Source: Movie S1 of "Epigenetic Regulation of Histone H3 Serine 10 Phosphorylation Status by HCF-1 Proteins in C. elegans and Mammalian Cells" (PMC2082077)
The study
The authors characterise C. elegans worms carrying deletions in hcf-1, which encodes the worm relative of the mammalian transcriptional coregulator HCF-1, and ask what the protein does in development, cell division and histone modification at different temperatures.

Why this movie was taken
It is the wild-type (N2) reference for films of hcf-1 mutant embryos. An early embryo was dissected from a gravid hermaphrodite grown at 12 °C, mounted on a 2% agarose pad under a coverslip and kept at 12 °C on a cooled stage. It is a single-panel, greyscale DIC (transmitted light) time-lapse with no fluorescent marker. The methods give one image every 7 s, played at 8 images per second; the file appears to show each image about twice. No clock or scale bar is visible in the frames supplied. The paper's matching still figure places the anterior pole at lower right; the movie probably has the same orientation. Part of another object is visible at the right edge.

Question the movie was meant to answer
How do the first cell divisions of a wild-type embryo proceed at 12 °C?

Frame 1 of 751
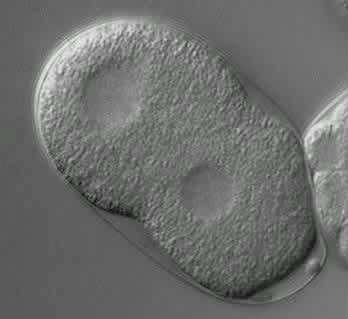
This is a wild-type *C. elegans* zygote, a single large cell packed with yolk granules inside its eggshell. DIC shows nuclei as smooth areas because they exclude those granules.

Normally, the sperm-derived centrosomes help set the posterior pole. Cortical actomyosin then flows anteriorly and PAR proteins sort into opposing domains. The oocyte pronucleus travels along microtubules to meet the sperm pronucleus, and the spindle that follows is pulled posteriorly, giving a larger AB and a smaller P1 cell. This film sets the wild-type timing and geometry at 12 °C, against which chromosome, spindle or cytokinesis defects in hcf-1 mutants can be judged.

The embryo is now probably in late prophase of the first cycle, with its pronuclei still apart. One lies near the posterior pole, presumably paternal. The other, presumably maternal, is already near mid-embryo, so it has probably covered much of its migration. The small body in the gap under the eggshell at the opposite end is probably a polar body, which supports that end as anterior.

Indentations on both flanks fit the pseudocleavage furrow, a transient actomyosin constriction. A two-cell embryo is less likely, since no membrane crosses the cytoplasm between the nuclei. The posterior clearing's soft outline may include centrosomal cytoplasm or reflect focus.

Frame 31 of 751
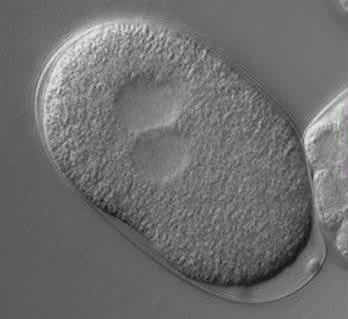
The maternal pronucleus completes its migration and meets the paternal one in the posterior half. Its approach is slow at first, then speeds up before contact about halfway through the interval. This acceleration fits dynein carrying it toward the minus ends of microtubules from the sperm centrosomes: the closer it gets, the more microtubules it can engage. The paternal pronucleus also moves inward from the posterior cortex, probably with its asters. That supports the earlier assignment of the two pronuclei.

After contact, the pronuclei stay together and their facing sides flatten into a shared boundary, without visible fusion. Both remain clear and bounded, so their envelopes have probably not broken down. The boundary tilts slightly, which may be the start of centrosome–pronuclear rotation, but the pair has not yet centred.

Meanwhile the pseudocleavage furrow relaxes, as expected of a transient constriction. One flank becomes nearly smooth, the other keeps a shallow dent, and the anterior end rounds up as cortical actomyosin contractility subsides.

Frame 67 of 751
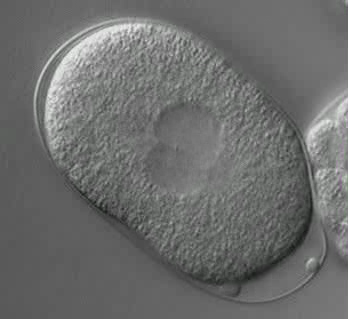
The embryo centres its joined pronuclei and turns them toward the long axis, setting up the first spindle. The pair moves anteriorly from the posterior half to mid-embryo, mostly in the middle of the interval, then nearly stops. Meanwhile the boundary between the pronuclei swings from nearly crosswise to much closer to the long axis. Centrosomes normally sit at the two ends of that boundary, so this is centrosome–pronuclear rotation, supporting the earlier hint. In other work dynein acting on astral microtubules drives both movements, and an aligned spindle lets the division split polarity domains into AB and P1.

Late in the interval, the shared boundary and the outer outline of one pronucleus, probably the maternal one, soften while its partner stays crisp. A second small body, probably the other polar body, comes into view at the anterior surface at the same time, so the focal plane has moved. The softening is therefore no evidence of envelope breakdown, and no chromosomes or spindle are resolved.

The shallow flank indentation persists, so pseudocleavage relaxation is not quite complete.

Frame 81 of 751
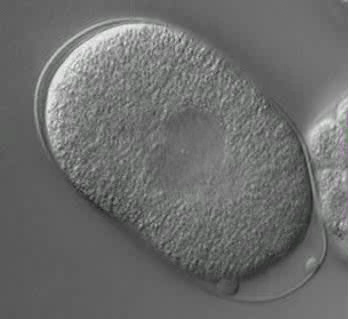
The zygote holds its centred, rotated pronuclei at mid-embryo and does not visibly change stage in this interval of about 50 s. The shared boundary and the outline of the pronucleus that had already softened fade further, while the other outline stays crisp longer and then blurs too. The anterior polar body becomes more prominent over the same seconds and the embryo's edge changes focus, so a drifting focal plane explains the fading best. Envelope breakdown is not shown.

In other work, nuclear pores come apart before the lamina and membrane remnants disappear, so some loss of the pore barrier could precede anything DIC can show [PMC10355831]. Yolk granules still do not fill the clearing, as expected if both envelopes keep them out. A speck near the former boundary cannot be identified, and no spindle is resolved.

The clearing barely moves, so centring is essentially complete. The flank indentation flattens further, consistent with continued pseudocleavage relaxation.

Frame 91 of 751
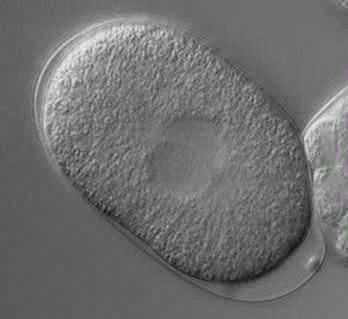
The zygote is still preparing its first spindle, and its two pronuclei remain side by side at mid-embryo with distinct outlines. A curved edge between them is clear again as the focal plane shifts, fades when focus moves away, then returns. Pronuclei would not rebuild their envelopes within seconds, so both envelopes are evidently still in place and the fading before this was optical. Some loss of pore barrier could already have begun, but DIC cannot show it.

The better plane also reveals softly cleared, granule-poor cytoplasm at opposite ends of the pair, roughly along the long axis. Yolk granules line up in faint rays on the anterior side. These are probably the two centrosomes with their asters, whose dense microtubules exclude granules or align them. Their placement strengthens the case that rotation is nearly complete: the poles seem set for a spindle along the anterior–posterior axis. The pair barely moves, so centring is holding, and no spindle or aligned chromosomes are resolved.

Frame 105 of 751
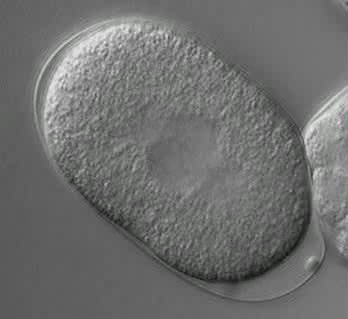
The zygote now appears to be passing from prophase into prometaphase, as its pronuclear envelopes lose their form and the spindle poles take over the centre. The boundary between the pronuclei fades first, while their joint outline is still round and fairly sharp. In the second half of the interval that outline softens, turns angular and dents on the side facing the anterior pole. A focus shift could blur an edge, but it explains a lasting shape change less well, so this is the first real evidence for envelope breakdown.

Granule-poor cytoplasm at the two ends of the clearing becomes more obvious, and yolk granules line up in short streaks beside its posterior end. The centrosomes are probably nucleating more microtubules as mitosis begins, which push granules aside and may deform the weakening envelopes. The poles stay close to the long axis and the clearing hardly moves, so alignment is holding. Chromosomes and spindle fibres remain unresolved.

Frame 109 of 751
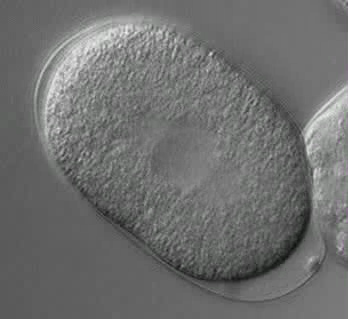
The zygote remains in early mitosis, and only about 15 s have probably passed. The nuclear region between the two centrosomes looks somewhat smaller and more angular, flattened where it faces the posterior pole and drawn to a blunt point toward the anterior. This fits weakened pronuclear envelopes yielding as spindle microtubules press and reach into the nuclear space, and supports the last note's call of envelope breakdown. The focal plane shifts away and returns to a slightly different level, however, so some of the apparent shrinkage may be optical.

Granule-poor cytoplasm still caps both ends of the clearing, so the asters probably keep excluding yolk. Their line stays near the long axis at mid-embryo, with no sign yet of the posterior displacement that normally comes later and makes the division unequal. Neither chromosomes nor spindle fibres are resolved.

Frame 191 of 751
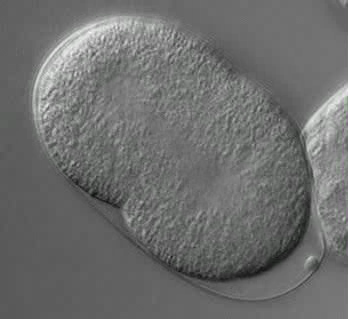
The zygote builds its first spindle, elongates it and begins unequal cytokinesis, all within about 5 min. The nuclear outline dissolves first, confirming envelope breakdown, and a slender granule-poor spindle region takes its place along the long axis. Its polar clearings then spread apart, mainly later in the interval, so the embryo has probably passed through metaphase into anaphase, though chromosomes are not resolved. The posterior pole moves farther and its clearing broadens, leaving the spindle's midpoint slightly posterior. In other work, PAR polarity gives the posterior cortex more GPR-1/2–LIN-5–dynein pulling force, which explains this shift.

Only near the end does a cleavage furrow cut sharply into one flank, with a shallow dent opposite. Spindle signals normally activate RhoA and an actomyosin ring between the asters; uneven ingression is common here. The cell also lengthens into the posterior eggshell gap, probably as the ring squeezes cytoplasm outward. The furrow lies slightly posterior, foreshadowing a larger AB and a smaller P1.

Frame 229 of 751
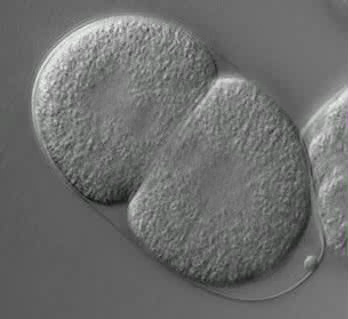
The zygote completes visible furrow ingression, splitting its cytoplasm into AB toward the polar-body end and a slightly smaller P1 in roughly 2 min. The size difference supports the earlier orientation and fits an off-centre spindle dictating where the cytokinetic ring forms. The furrow closes unevenly: the flank that indented first deepens into a notch and then slows, while the opposite flank starts later and sends a membrane fold much deeper. The first side advances again only near the end, when a continuous boundary crosses the plane.

Non-muscle myosin II probably constricts the actin ring, while new membrane lines the daughters. Fine lines beside the late furrow may be membrane folds. Granule-poor cytoplasm bridges the daughters until late, probably the spindle midzone being squeezed. Severing of that last bridge cannot be judged here.

Each daughter inherits a soft clearing, likely centrosome and aster with chromosomes nearby, but no crisp nuclear outline has returned, so nuclear rebuilding is not yet evident.

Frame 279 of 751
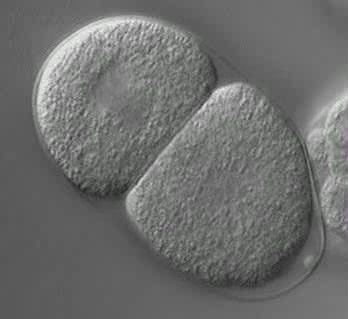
The embryo consolidates its first division: over about 3 min, the AB–P1 boundary changes from faint, partly doubled lines into one straight, sharp interface. The two new membranes are probably being pressed together and adhering. In other work, E-cadherin (HMR-1) helps join early blastomeres, and a flat interface fits two cells with similar pressure. No gap reopens, so the furrow has not regressed and cytokinesis is holding, although DIC cannot show abscission.

P1 keeps a granule-poor clearing that becomes better outlined and stretches obliquely toward AB. It probably contains the remains of the posterior spindle aster, perhaps with a re-forming nucleus beside it. AB's clearing instead fades gradually. Its aster may be shrinking as mitosis ends, but the polar body and eggshell at that end blur too, so a focus shift is at least as likely. Neither cell shows a crisp nucleus yet, so this does not establish that one exits mitosis first.

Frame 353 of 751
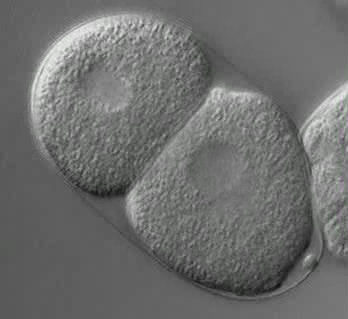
Both daughters are leaving mitosis and rebuilding interphase nuclei over about 4 min. P1's oblique clearing gathers into a compact, sharply edged disc slightly farther from AB, so a closed envelope is probably excluding yolk while nuclear import swells the decondensing chromatin. A softer granule-poor zone still extends beyond the disc toward the posterior, perhaps centrosomal cytoplasm. AB's clearing returns from about mid-interval and becomes larger and rounder, so its earlier fading was probably mostly focus rather than a shrinking aster. Its edge remains softer, but that may be focal depth too. AB usually runs the faster cell cycle, so the sharper P1 nucleus does not show that P1 is ahead.

Meanwhile, the AB–P1 interface bends into a shallow S, then nearly straightens. AB's corner juts alongside P1 and its anterior surface flattens in places. Shifting actomyosin tension in the two cortices is the likely cause. The cells stay joined without furrow regression.

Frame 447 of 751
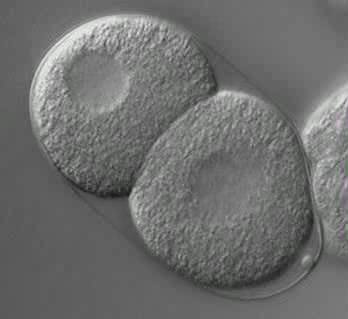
Both daughters are enlarging their interphase nuclei, probably while they replicate DNA: early *C. elegans* cycles alternate S phase and mitosis with essentially no gap phases. Over about 5.5 min P1's nucleus grows steadily into a large, smooth disc with a clear edge, nearly doubling in cross-section, and drifts a little toward the posterior. Continued nuclear import and chromatin decondensation would explain the swelling. AB's clearing also stays large and shifts toward the cell centre, but its edge softens in the second half. Adjacent centrosomal cytoplasm or a focus change may blur it, so this is not good evidence of envelope breakdown, and edge sharpness still does not rank the two cycles.

Meanwhile AB loses its angular corners, draws back from the anterior eggshell and bulges into P1, bowing the once nearly straight interface. In other work this AB-to-P1 bulge develops late in the two-cell stage because myosin-rich AB has the higher cortical tension and internal pressure [PMC3254656], which is the likely cause here. Neither cell shows a spindle, so mitotic rounding is not established.

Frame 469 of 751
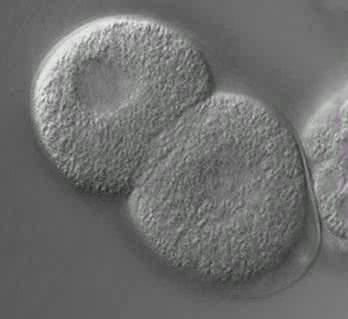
Both cells remain in interphase or early prophase, with no convincing sign that either has entered mitosis. P1's nucleus stays a smooth disc for most of this roughly 75 s interval. Only in the last 15–30 s does it turn angular, its edge soften on the side facing AB and yolk granules encroach on the rounded outline. That could mark a weakening envelope, but P1 normally enters mitosis after AB, and the focal plane shifts at the same moment: the eggshell and the polar body in the anterior gap also blur, and the cell interface looks doubled. A tilted slice through an intact nucleus is the simpler explanation.

AB's broad clearing fades gradually across the whole interval, with a soft edge and no abrupt change of shape. AB is the cell expected to enter mitosis first, but the steady fade in step with the drifting focus is not good evidence of envelope breakdown. Neither cell shows condensed chromosomes or a spindle. They remain joined, with AB still bulging into P1 and no sign of a new furrow.

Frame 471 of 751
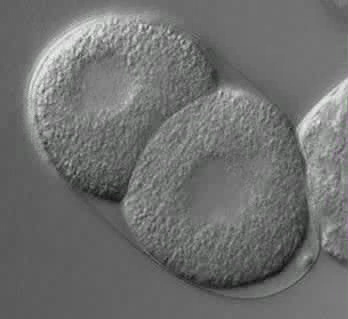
Little biology can change in the roughly 7 s since the last frame; the focal plane has shifted, giving a better test of the two nuclei. AB still has a large, granule-free nucleus near its centre, so its recent fading was indeed optical, and nothing here suggests that its envelope has broken down. A softer granule-poor patch beside it may be centrosomal cytoplasm, as expected if AB is maturing its centrosomes ahead of mitosis.

P1's nuclear region, by contrast, stays somewhat angular and softly bounded even though the eggshell and the polar body in the anterior gap are now crisp. P1's nucleus may simply lie at a different depth, so this does not show that its envelope is weakening. No spindle or condensed chromosomes are resolved in either cell, and neither can be called mitotic.

The cells meet along one smooth curve with AB bulging into P1, so the doubled interface was a focus effect. The bulge fits the earlier reading that AB's cortex is the tenser one.

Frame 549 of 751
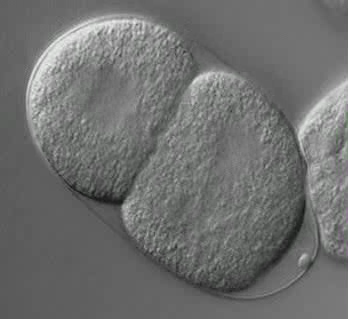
AB, the cell beside the polar body, enters mitosis first and elongates across the embryo. Its nucleus loses its outline over the first minute or two and granules close in, while the eggshell and the polar body stay in focus, so this is probably envelope breakdown. A smaller, off-centre clearing remains, perhaps one spindle pole. In about the last 45 s AB abruptly lengthens crosswise and its bowed boundary with P1 straightens. Anaphase elongation on a transverse spindle, AB's usual orientation, is the likely cause. A flattening of the bulge just before AB's cytokinesis is also described in other wild-type embryos [PMC3254656]. Chromosomes are unresolved and no clear furrow has formed.

P1's nucleus returns to a crisp disc and keeps swelling for most of the interval, so its earlier angularity was not envelope breakdown. It softens and becomes irregular only at the end, perhaps as P1 enters mitosis. The delay fits P1's slower cycle, attributed elsewhere to less PLK-1 and CDC-25 and stronger checkpoint activity.

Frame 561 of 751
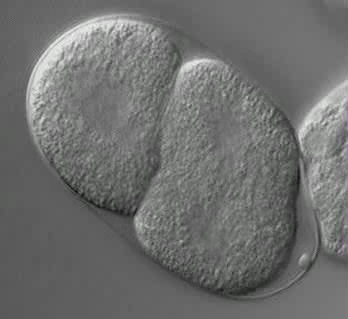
AB is completing anaphase and beginning cytokinesis while its spindle axis skews. Over about 40 s, a second granule-poor clearing becomes evident near AB's opposite end. The two clearings probably mark separated spindle poles with chromosomes nearby, supporting the earlier reading of a transverse spindle. AB narrows between them: its P1-facing side curves inward, with P1 filling the hollow, and by the end a shallow dent forms on the anterior side. This is probably the start of an actomyosin furrow.

AB's two ends shift in opposite directions, one sliding posteriorly past P1's shoulder and the other anteriorly, so the AB–P1 boundary swings round. In other work, eggshell confinement and chiral cortical flows help tilt the dividing AB. The end moving posteriorly becomes ABp and marks the dorsal side, so that is its likely fate here.

P1's clearing stays soft and irregular as granules encroach, consistent with envelope breakdown shortly after AB's, though focus could contribute. P1 shows no spindle yet.

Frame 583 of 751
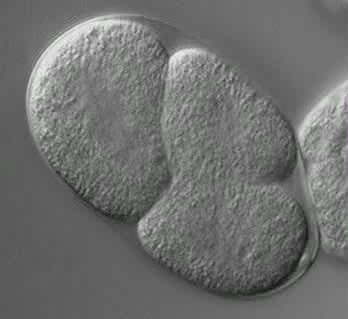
AB is now clearly in cytokinesis, and its furrow cuts mainly from the anterior, contact-free side. In roughly 75 s the shallow dent there becomes a deep notch. The notch seems to slow midway, then extends as a narrow slit where the two lobes press together, probably as an actomyosin ring draws membrane inward. On the other side no comparable fold enters. P1 instead fits into a sharpening angle in AB at about the same level. In other work, contact with P1 restrains cortical flow in AB and helps make its furrow one-sided. Granular cytoplasm still joins the lobes widely, so division is incomplete.

The prospective ABa swells into the anterior gap beside the polar body, while the prospective ABp slides slightly farther posteriorly along P1, so the skew continues.

P1's clearing grows longer and less regular, roughly along the embryo's long axis. A spindle may be assembling there, in P1's usual orientation, but no poles or chromosomes are resolved and P1 has no furrow.

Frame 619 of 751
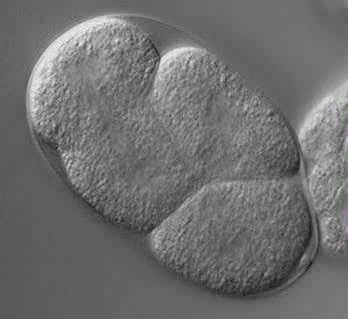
AB has completed visible furrow ingression and P1 now starts its own cytokinesis, making the transition toward four cells. The slit between ABa and ABp deepens from the anterior side and reaches P1's contact in about the first minute. It then sharpens into a continuous interface, though abscission cannot be judged.

P1's granule-poor band lengthens along the long axis, and its broader ends move toward the posterior pole and ABa. This supports the earlier suggestion of a spindle, now probably in anaphase, though chromosomes are unresolved. P1's anterior end also pushes farther between ABa and ABp.

Only in the last 20 s or so does P1's exposed flank dent abruptly, while its side facing ABp curves inward. The dent lies toward the posterior, predicting a larger EMS and smaller P2, as expected if posterior cortical pulling again displaces the spindle. P1's furrow begins roughly 3 min after AB's, so the daughters' asynchrony is now visible in cytokinesis itself.

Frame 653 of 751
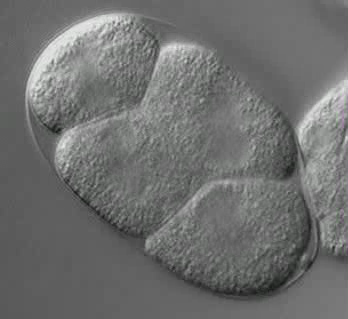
P1 completes visible furrow ingression, giving a compact posterior P2 and a larger EMS and bringing the embryo to four cells. Over about 2 min, the dent in the exposed flank becomes a sharp cleft, while P2's border against ABp folds inward from the other side. Granular cytoplasm joins the sisters through a narrowing neck for roughly 40 s. A continuous boundary crosses it by about 80 s and then sharpens, though abscission cannot be judged. P2's smaller size bears out the posteriorly placed furrow.

P2 now touches EMS and ABp but, in this plane, not ABa. In other work, P2 uses that contact to signal through APX-1 to GLP-1/Notch in ABp, making it differ from ABa, while its Wnt signal polarises EMS. The EMS–ABp border has faded from view, probably because it lies obliquely, so EMS cannot be measured.

ABp's clearing grows broader and better bounded, and ABa's appears late. Their nuclei are probably re-forming ahead of those of P2 and EMS, although ABa's change may partly reflect focus.

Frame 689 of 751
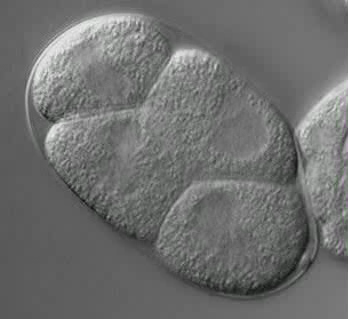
The four cells are leaving mitosis in the order they divided, with the AB daughters' nuclei ahead of those in the P1 daughters. Over about 2 min, ABp's clearing swells steadily into a large, smooth-edged disc. This fits a sealed envelope importing protein while chromatin decondenses. ABa's clearing also rounds out by mid-interval, then softens, more likely from focus than regression.

In the second half, P2's diffuse clearing gathers into a compact patch near its contacts with EMS and ABp, so its nucleus is probably re-forming. A softer extension toward the posterior side may be centrosomal cytoplasm. EMS keeps a narrow, indistinct clearing near P2, with no crisp nucleus. The lag supports the earlier ranking, though depth differences prevent ordering EMS against P2.

ABa retracts its pointed corner beside EMS and rounds, while EMS bulges toward the eggshell next to P2. Cortical tension and adhesion are probably rebalancing these contacts. The EMS–P2 boundary persists without furrow regression.

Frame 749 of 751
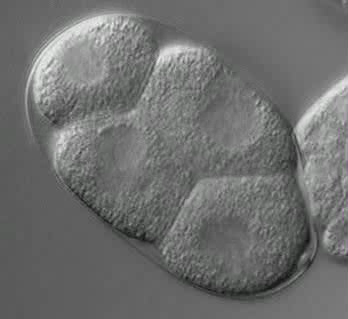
All four cells have now rebuilt interphase nuclei, so the film ends with a four-cell embryo in its next cycle, probably in S phase. Over about 3.5 min, P2's diffuse clearing moves away from its contacts with EMS and ABp, mostly in the first two thirds, and rounds into a crisp disc nearer the posterior eggshell. It goes where the softer zone had extended, so the new nucleus is probably following its centrosome along microtubules while import expands it.

EMS's clearing stays narrow until mid-interval, then widens beside P2 and gains a sharp edge only at the end. A late focus shift helps expose it, so I still cannot say that P2 rebuilt first. ABa's nucleus becomes clearer and drifts toward its cell centre, supporting focus as the cause of its earlier softening. ABp's remains large; its softer edge is probably optical.

P2 becomes more compact, perhaps as cortical tension rebalances. No cell shows a spindle or furrow, and the existing boundaries show no sign of regressing.

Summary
The zygote uses PAR polarity and microtubule forces to turn one cell into four unequal ones. Times assume 3.5 s per file frame. The pronuclei met at about 1 min, then centred and rotated by 4 min. Their envelopes probably broke down at about 6–7 min, and a posteriorly shifted spindle led to a furrow near 11 min. Visible ingression, complete by about 13 min, gave a larger AB and a smaller P1.

Both rebuilt nuclei by about 20 min. AB then bulged into P1; its envelope probably broke down near 29 min, and it elongated crosswise near 32 min and furrowed soon after while its axis skewed. P1 divided roughly along the long axis, furrowing near 36 min and giving EMS and a smaller P2 by about 38 min. All four cells had interphase nuclei by 44 min. The dynein, PAR and actomyosin mechanisms come from other work; DIC shows only their consequences.

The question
At 12 °C this embryo divides in the normal wild-type pattern: pronuclear meeting, centring and rotation (frames 1–105), unequal first cleavage (191–229), nuclear rebuilding (353), transverse then skewed AB division (549–619), and later, unequal P1 division (619–653). By frame 749 it has four cells with nuclei and no regressed furrow.

The movie answers clearly for sequence, geometry and completion of visible cytokinesis. It answers only partly for timing: there is no clock, and focus shifts blur envelope breakdown. The yolk granules and migrating pronucleus move between distinct images about as far as they do in 7 s in the mutant films, which supports 3.5 s per file frame without proving it. It cannot show chromosome alignment, segregation or abscission. One embryo cannot give the normal range, nor does it show what temperature changes.

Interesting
1. AB pulled back from the anterior eggshell and bulged into P1 (353–471), as described elsewhere from AB's higher cortical tension [PMC3254656]. The interface straightened as AB elongated (549), and by 561 P1 bulged into AB. The curvature may follow each cell's mitotic shape change, or P1 may simply fill AB's narrowing waist. I am fairly sure of the reversal, less of the cause. Test: myosin and membrane reporters with cortical laser ablation, with and without delayed AB mitosis.

2. The zygote's furrow started on one flank and slowed while the other overtook it (191–229). Unilateral furrowing is known in this cell and depends on anillin [PMC12013513]; the switch of the leading side is the unexplained part. Uneven ring contractility or coverslip compression could cause it. Moderately sure, since one plane is seen. Test: end-on imaging of myosin, anillin and septin in uncompressed embryos.

3. From first-furrow onset, AB took roughly 21–22 min to furrow and P1 about 25, a ratio near 1.15. The ratio avoids the frame-rate assumption. In a mutant film whose clock gives 7 s per frame, completed first cleavage to AB furrow took at least about 29 min, but that embryo had first failed cytokinesis and the clock restarts midway. The mutant cycle may be slower, or the stages may have differed in temperature. Unsure. Test: histone and tubulin reporters in many clocked embryos of both genotypes at several temperatures, with checkpoint or PLK-1 perturbation.

